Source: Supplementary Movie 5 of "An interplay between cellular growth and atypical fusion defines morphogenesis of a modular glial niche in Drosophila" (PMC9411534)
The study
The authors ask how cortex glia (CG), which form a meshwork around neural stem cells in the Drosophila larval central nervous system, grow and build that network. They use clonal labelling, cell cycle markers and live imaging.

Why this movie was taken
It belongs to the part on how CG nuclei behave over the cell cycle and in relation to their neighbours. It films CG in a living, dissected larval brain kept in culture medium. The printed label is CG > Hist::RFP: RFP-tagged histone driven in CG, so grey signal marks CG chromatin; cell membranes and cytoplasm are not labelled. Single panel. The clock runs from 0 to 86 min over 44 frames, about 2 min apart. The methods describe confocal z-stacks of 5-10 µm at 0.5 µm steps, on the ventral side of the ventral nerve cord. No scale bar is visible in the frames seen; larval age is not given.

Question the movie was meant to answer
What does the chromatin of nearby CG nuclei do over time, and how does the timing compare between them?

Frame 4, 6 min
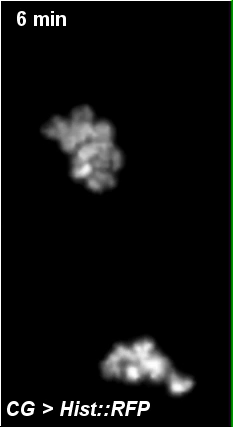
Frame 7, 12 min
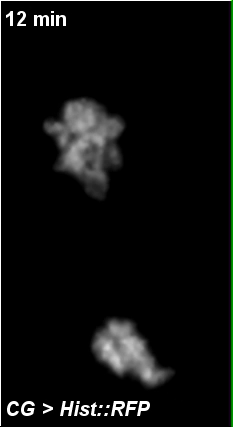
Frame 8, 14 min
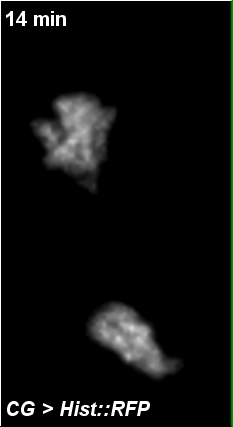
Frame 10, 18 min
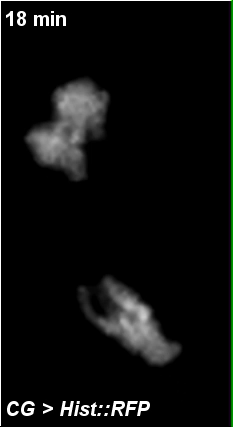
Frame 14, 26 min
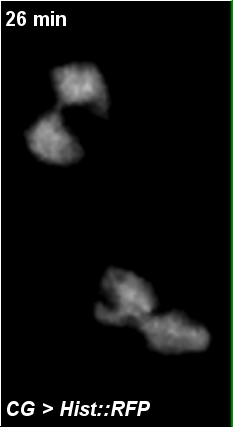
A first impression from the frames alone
Both nuclei pass through a three-armed chromatin shape before resolving into two sets, possibly a transient multipolar spindle. Seen: at 14-16 min the upper mass has a broad upper lobe, a side lobe and a pointed tail; by 18-22 min the side lobe and tail form one set opposite the upper lobe. At 18-24 min the lower mass has a thick arm and a thin curved strand at one end, around a chromatin-poor gap, and a third arm at the other end. The strand then shortens and folds into the thick arm's set by about 28-30 min. Three-into-two happens in both neighbours. Established: cells with extra centrosomes or genomes can form multipolar spindles that cluster into bipolar ones, a process that delays anaphase and favours lagging chromatin. Inference: one such process could explain the missing plate, the slow parting and the later bridges together. The notes treated the strand only as a trailing arm. Merotelic arms, crowding or projection of a folded mass could give similar outlines.

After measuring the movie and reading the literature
Two glial nuclei split slowly through irregular shapes
Two neighbouring fly glial nuclei split slowly into two through irregular shapes, and one of them has a clear third strand, but chromatin alone cannot say whether a third spindle pole was ever there.

Cortex glia wrap fly neural stem cells. Here two neighbouring glial nuclei divide together, and the first reader proposed that each passed through a three-armed stage, perhaps a brief spindle with extra poles. No movie opened labels spindle poles in these cells, so that cause cannot be tested here.

One of the two nuclei shows the stage clearly. From 18 to 24 min the lower nucleus scores three arms at every threshold, with near-background signal between strand and thick arm. The strand shortens and joins one set by 28 min. The upper nucleus is irregular from the start, with a count that changes with threshold and four or five bulges by eye. Both resolve into two sets.

The lower nucleus's strand holds about 4-12% of projected signal, depending on where it is cut. That is a minor share, perhaps one to three chromosome arms if the nucleus is near diploid (inference). Among three other dividing nuclei, none has such a strand. Two are multi-lobed, including a normal division with an obvious plate; one splits cleanly. Lobes alone therefore do not reveal poles.

Several results go against a simple ordinary division. Neither nucleus shows a plate. Necks thin over 6-8 min against 2 min in the two comparison movies measured. The normal division's lobes last about 3 min, and its residual arms reach only 0.8%. I had argued that chromatin had already smoothed before the fork, as in mitotic exit. A direct texture measure, which does fall in the normal division, did not fall before the lower fork. I withdraw that argument; the dimming may be spreading.

The best-supported reading, at about 60%, is a slow, irregular two-way division with trailing chromosome material. Flattening of a cup-shaped mass may contribute, because a hole opens into the fork. A transient multipolar spindle remains possible, at about 15-18%: these glia can be polyploid and can fuse.

The authors use the movie for synchrony. Fig. 4a prints the forked 18-min nucleus without comment; Supplementary Fig. 3 and the Fig. 10 model add nothing on poles. Anaphase bridges in another polyploid fly glia and pole clustering with lagging chromosomes in cancer cells are known. What remains is one nucleus with an undiscussed strand. Three-dimensional imaging with tubulin and centrosome labels would decide.

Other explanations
1. Transient multipolar spindle clustering to two: about 18%. For: no plate in 2 of 2, slow parting, chromatin still textured at the arms stage, some CG are polyploid and can fuse. Against: minor third arm in the lower nucleus, no stable three in the upper. Direct test (poles, centrosomes) cannot be run.
2. Merotelic, tangled or under-replicated chromosomes: a specific form of the favoured reading, not separable from simple trailing arms; kinetochores unlabelled.
3. Projection or rotation of a tilted or cup-shaped set: about 15%. For: hole opens into a fork. Against: strand shortens over about 4-6 min, though rotation could mimic this. 3D test cannot be run.
4. Culture or light stress as sole cause: about 7%. For: both nuclei are odd and slow together. Against: both end as smooth nuclei; Movies 3 and 4 divide without such a strand in explants.

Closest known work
Nearest by system: PMC9411534 (opened), same movie, shape printed but not discussed. Nearest by mechanism: PMC2719800 (passages opened), multipolar prometaphase becoming bipolar and leaving lagging chromosomes in colorectal cancer cells, with poles labelled. PMC5818001 (passages opened): endomitosis in another fly glia, with anaphase bridges stated; no three-armed stage in passages read. PMC9485224 (passages opened): dual spindles in experimentally fused fly neuroblast-GMC cells. PMC6422193, PMC3208627: openings in search results only. Left as new: one cortex glia nucleus with a free third strand that rejoins a set. No multipolar cortex glia spindle was found in ten title/abstract searches of open papers.

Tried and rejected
Withdrawn: my earlier claim that chromatin was smoother before the fork; texture measured in a check says otherwise. Widened: strand share from 3.4-6% to about 4-12%, because opening misses the base. Arm counting cannot diagnose poles (3-4 in normal anaphase). The first upper two-lobe fit at frames 3-8 was corrupted by a bright edge column and redone. Opening finds only tips (about 1%) of the upper arms, so their broad lobes are unmeasured. First script failed, rerun in a check. Ploidy was not compared between movies: display scaling differs.

